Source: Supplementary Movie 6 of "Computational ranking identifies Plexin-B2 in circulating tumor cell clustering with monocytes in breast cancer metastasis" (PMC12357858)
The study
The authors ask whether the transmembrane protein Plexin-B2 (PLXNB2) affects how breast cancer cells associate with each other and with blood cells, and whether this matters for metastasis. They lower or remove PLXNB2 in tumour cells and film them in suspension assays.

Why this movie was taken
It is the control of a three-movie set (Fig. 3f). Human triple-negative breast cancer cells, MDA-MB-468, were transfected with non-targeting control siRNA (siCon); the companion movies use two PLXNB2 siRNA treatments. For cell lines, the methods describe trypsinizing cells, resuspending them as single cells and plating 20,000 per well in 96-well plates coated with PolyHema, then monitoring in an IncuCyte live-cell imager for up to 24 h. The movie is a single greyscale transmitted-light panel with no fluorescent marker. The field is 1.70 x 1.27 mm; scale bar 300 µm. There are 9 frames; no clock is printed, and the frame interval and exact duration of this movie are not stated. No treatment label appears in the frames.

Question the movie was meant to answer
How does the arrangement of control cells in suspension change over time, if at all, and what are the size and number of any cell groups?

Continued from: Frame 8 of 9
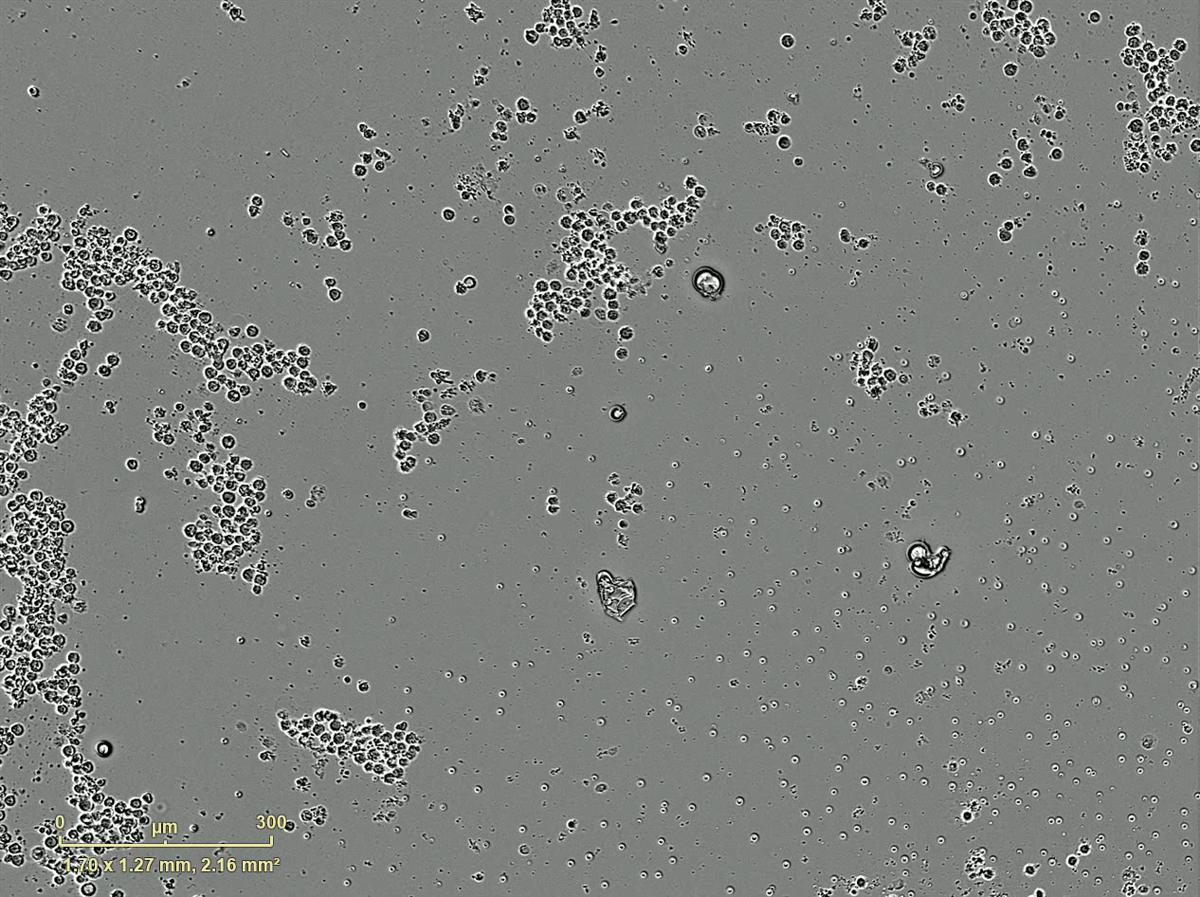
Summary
Trypsin-separated MDA-MB-468 cells, denied integrin anchorage by PolyHema, associate in two steps: passive drift brings them together, then weak cell-cell attachment probably holds some contacts. No clock or frame interval is given, so times are frame numbers. In frame 1, about 500 round cells lie mostly as singles, pairs and short chains. By frame 2 they gather into chains and an open raft, and by frame 3 into a branched network of just over 200 cells, while the lower region on the opposite side loses cells. Counted cells rise by at least a quarter between frames 1 and 3, so drift probably also brings cells in from outside the field. The largest raft packs more closely in frame 4, but a gap divides the rafts in frame 5. Rafts then merge, stay pierced by holes and part through frame 7. One group of about 11 smooth cells stays in place from frame 4 to frame 6, keeping most of its neighbours between frames 5 and 6. In frame 8 a central group of 60-80 cells holds its form and a lower group of about 50 pivots in one piece, while the largest raft has broken into groups of about 100 or fewer. Cells stay round and essentially in one layer, with no convincing compaction, while ragged cells and fragments accumulate. Frame 9 repeats frame 8, so frame 8 is the end state on film.

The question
The movie largely answers it. Control cells change from dispersed (frame 1) to clustered (frames 2-3), so clustering starts early. From frame 3 to frame 7 the largest connected group holds roughly 200-250 cells, joined in frames 4-8 by one to four others of about 40 to 130, plus perhaps one to two dozen smaller groups of 5-30 and remaining singles. In frame 8 the largest group is about 100. Counts are estimates, because rafts cross the field edge and touching cells blur group boundaries. Group size does not rise steadily; rafts split and rejoin. Drift and adhesion cannot be fully separated. In the two companion knockdown fields the largest groups reach only about 45 and 30 cells; the first starts with a similar number of cells, the second with fewer. That fits Plexin-B2 aiding association, but one field each, with uneven drift, cannot prove it.

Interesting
1. The cells cohere without compacting (frames 3-8). In other work this line also forms loosely adhered spheroids despite expressing E- and P-cadherin [PMC13116449], so looseness may be a property of the line; incomplete junctions after trypsin, or low contractility, could add to it. I am confident of the loose form, not the cause. E-cadherin and actin imaging, calcium chelation, or enzyme-free detachment would test it.

2. Smooth, round cells become scarce in the sparse quadrant farthest from the rafts, falling from about 100 in frame 1 to about 15 in frame 8, and many that remain look ragged, whereas rafts retain many round cells. Contact might protect against anoikis, the death of unanchored cells; CD44-mediated aggregation is reported to favour survival of detached tumour cells [PMC10692920]. Confidence is low: drift removed many healthy cells early, and rafts also contain ragged ones. Live caspase and membrane-integrity dyes, with tracking and varied seeding density, would tell.

3. Small particles multiply, and scattered rings appear across the sparse region by frame 2. About half of the rings stay in the same place from one frame to the next while cells drift far, so most are probably fixed to the well, such as blisters in the coating, rather than floating vesicles; large debris also rounded up between frames 1 and 3. Other fragments, beside ragged cells, could be apoptotic bodies. Annexin V and membrane dyes, with a cell-free coated well, would separate these.

